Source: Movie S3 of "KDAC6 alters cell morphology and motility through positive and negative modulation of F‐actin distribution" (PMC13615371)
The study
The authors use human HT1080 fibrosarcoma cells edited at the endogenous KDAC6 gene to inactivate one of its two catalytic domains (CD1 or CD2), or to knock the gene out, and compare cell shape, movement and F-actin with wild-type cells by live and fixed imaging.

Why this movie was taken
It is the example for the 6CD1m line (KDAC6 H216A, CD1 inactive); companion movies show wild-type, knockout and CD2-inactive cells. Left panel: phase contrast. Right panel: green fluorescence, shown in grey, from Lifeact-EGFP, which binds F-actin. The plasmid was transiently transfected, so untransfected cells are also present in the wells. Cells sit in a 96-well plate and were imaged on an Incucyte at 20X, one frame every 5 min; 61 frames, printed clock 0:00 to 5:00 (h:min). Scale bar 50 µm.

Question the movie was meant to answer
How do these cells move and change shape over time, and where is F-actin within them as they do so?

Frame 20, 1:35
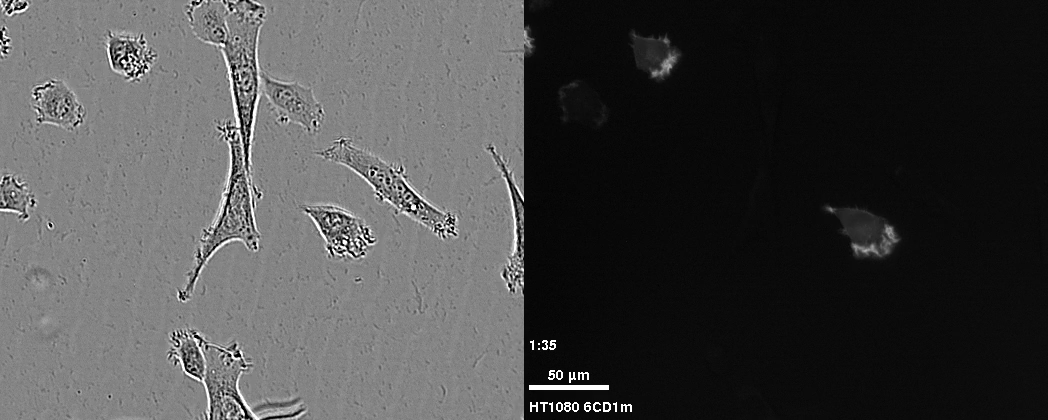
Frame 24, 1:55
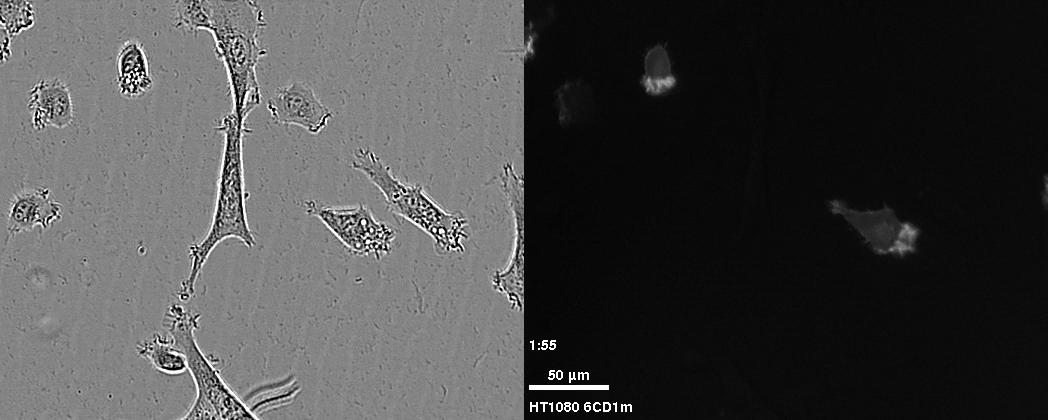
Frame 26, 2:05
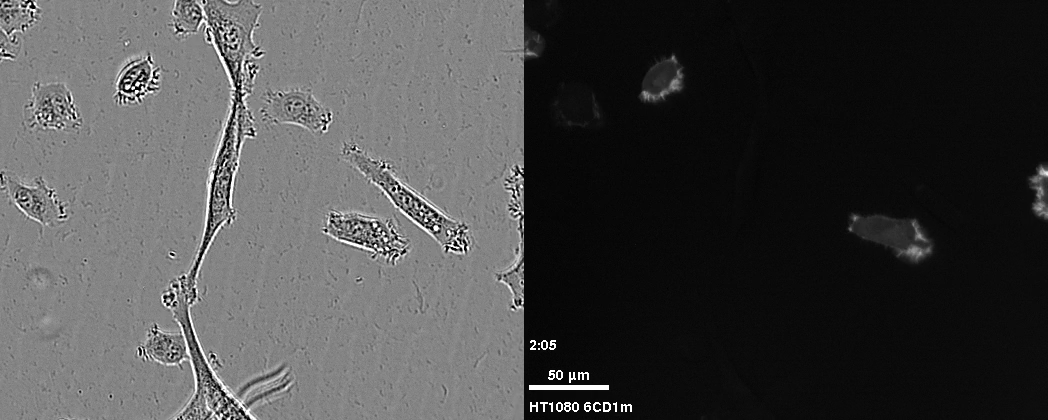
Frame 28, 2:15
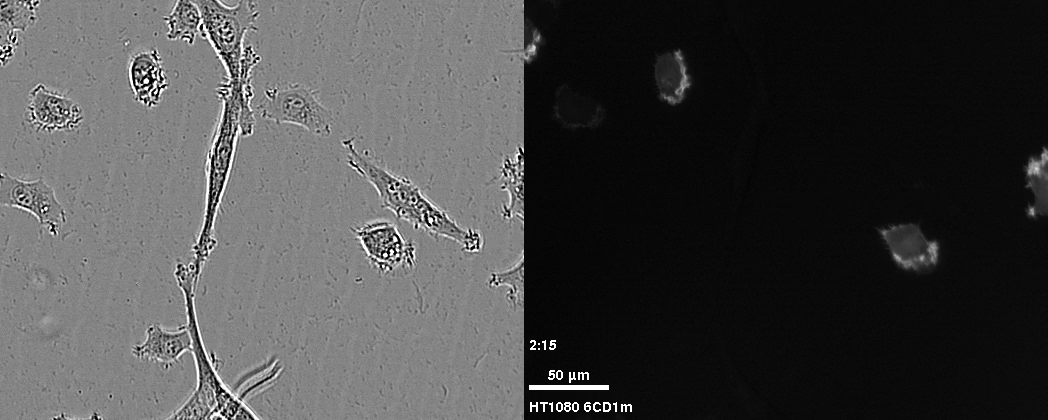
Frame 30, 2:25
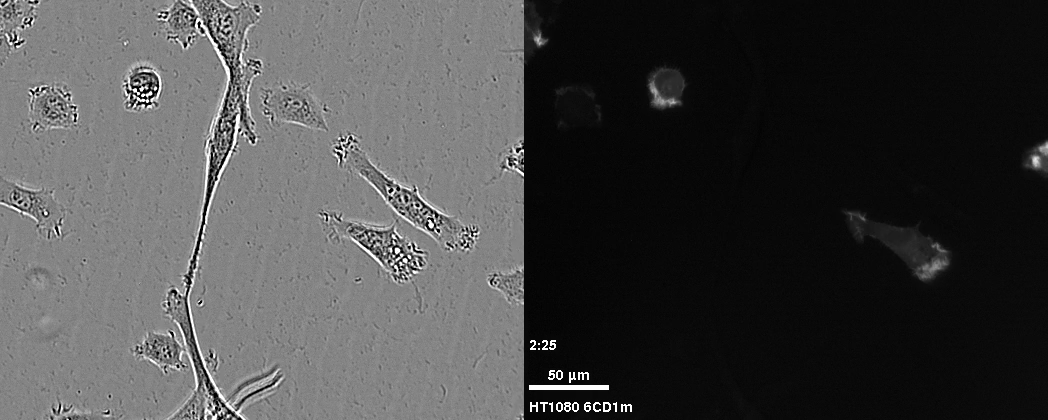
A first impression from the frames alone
Tails gain F-actin signal shortly before they recoil. The rear repeatedly becomes a ruffled or spiky Lifeact-rich protrusion and then snaps in (recoils ending 1:30, 1:50, 2:05, 2:35 and 3:15). By my earlier measurement the tip signal had risen in the 5 min before each of these. If tails failed because actin assembly stopped, dimming should come first. Possible readings are that new rear protrusions adhere poorly, that assembly adds to the tension that breaks them, or that the tip thickens just before release. The exception at 4:05 dimmed, but was already withdrawing.

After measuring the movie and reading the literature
Tail brightening before recoil is not general
In one crawling cell the back tip was 13–31% brighter for an actin dye before five chosen snap-backs, but total dye in the last 19 µm of tail rose before only one of them, and of 54 snap-backs in four movies only 19 followed a rise in brightness.

The central cell of the CD1-inactive movie crawls with a bright ruffled front. Its opposite corner repeatedly puts out a narrow, spiky extension that is pulled in within one 5-min frame; this is plain in Lifeact and phase. The first reader said the tip gains F-actin signal before each of five such recoils.

The claim needs three tests that this movie cannot give: a volume or membrane marker, an adhesion or myosin marker, and frames fast enough to order the events. What follows concerns brightness only.

Mean signal within about 9 µm of the tip does rise before all five (x1.13 to 1.31), against 9 of 22 other intervals. The result weakens when one asks what rose. Within 5 µm four of five rise; before the largest recoil the tip proper dims, and the white blob appears only after the tail has collapsed. Summed over the last 12 or 19 µm, signal rises in one of five, and tip area falls in four. So density rises in a mostly shrinking tip; added actin is not shown. Narrowing is not a full account either, as area and density changes are uncorrelated over all intervals.

The list was selective. The same tip recoiled at 2:55 after its mean fell by 21% and its total by half. Because my first automatic tracker excluded the two largest jumps, I reran it with a wider limit. It then recovers all five rises. Across the four movies, 19 of 54 recoils follow a density rise, against 118 of 241 other intervals, which is the opposite direction. Wild type gives 6 of 13, knockout 1 of 11, other cells of the same movie 4 of 13; CD2-inactive gives 2 of 2, too few. Knockout tails can be seen to recoil long and dim.

Evidence against my reading: in the central cell, recoils above 20 px are 6 of 8 up, and above 30 px 4 of 4. Pooled recoils above 20 px are 10 of 20, so the opposite trend needs the smaller recoils. Only two recoils above 30 px exist outside this cell, so the pattern for very large recoils is untested elsewhere.

The paper does not discuss rear signal or recoil in the passages read; Fig. 3 was not available. Rho activity rising before retraction is published, including in HT1080, and could explain a true densification.

Conclusion: a real density rise in one cell, but no evidence that tails generally gain F-actin before they recoil. Cause is untested.

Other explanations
1. Contraction or compaction already under way in the last frame before recoil (about 18%). For: signal condenses during the 2:35 recoil (x3.3 at 8 px); total does not rise; RhoA activity is published to rise before retraction. Against: before 2:00 and 2:35 the tip was still moving outward (7 and 16 px). Untested: no myosin marker.
2. Added actin in a poorly adherent second protrusion (about 10%). For: tips are ruffled and sometimes advance rearward; 1:50 gains total Lifeact; 15-px total is slightly up in 4/5. Against: 1 of 5 gains total at 30 px; WT and KO do not repeat it. Adhesion untested.
3. Specific to CD1 inactivation (about 4%). Against: other cells of the same movie 4/13 up. Weakly for: their >20 px recoils are 2/3 up.
4. Pure display, focus, bleaching or frame artefact (about 3%). Against: body signal changes by only 0.93-1.04 over the five intervals, consecutive frames all differ, phase shows the same shapes.
5. Actin dims before recoil as a rule: suggested by knockout (1/11 up) but not by wild type (6/13, p=0.60), and confounded by narrowing.

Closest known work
Nearest: PMC8942371 (opened): HT1080 cells with Rho/Rac sensors and a LifeAct probe at 10 s; high RhoA-GTP preceded retractions; the authors state F-actin dynamics were not analysed. Same cell line and retraction alignment; differs in GTPases at edges rather than F-actin in tails. What would be left as new is only the tip density rise before large recoils in one cell, which is not established.
PMC11378911 (opened): endothelial edges; Rho rises before retraction onset, then ERM and myosin act.
PMC6863396 (opened): Ect2-RhoA promotes F-actin organisation and rear retraction in 3D matrix or durotaxis.
PMC7380942 (opened): GTPase waves reach the rear, with RhoA spikes; the rear then retracts.
PMC5863766 (opened): Dictyostelium; myosin II polarises before F-actin in repellent-driven rear retraction, with relatively low F-actin at the rear. Other system, opposite to the claim.
PMC10881163 (abstract only): fibroblasts show irregular, abrupt retractions of a narrow trailing edge.
PMC6635457 (opened): matches only in abstract and references; adds nothing direct.

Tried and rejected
Body normalisation as the cause: rises survive raw. Mask threshold 6/9/12: survive at 15 px. Duplicate frames: none. First automatic rear tip: wrong at frames 32, 34 and 40, so hand-placed tips were used for named events. First tracker (38-px limit) missed 31->32 and 39->40, which favour the reader, and counted some cell-frames twice (30% of 63); replaced by a 60-px, direction-matched, de-duplicated run (35% of 54). Thinning as sole cause: not supported by the area-density correlation. Limits: tips include side tips; few cells; p values descriptive.

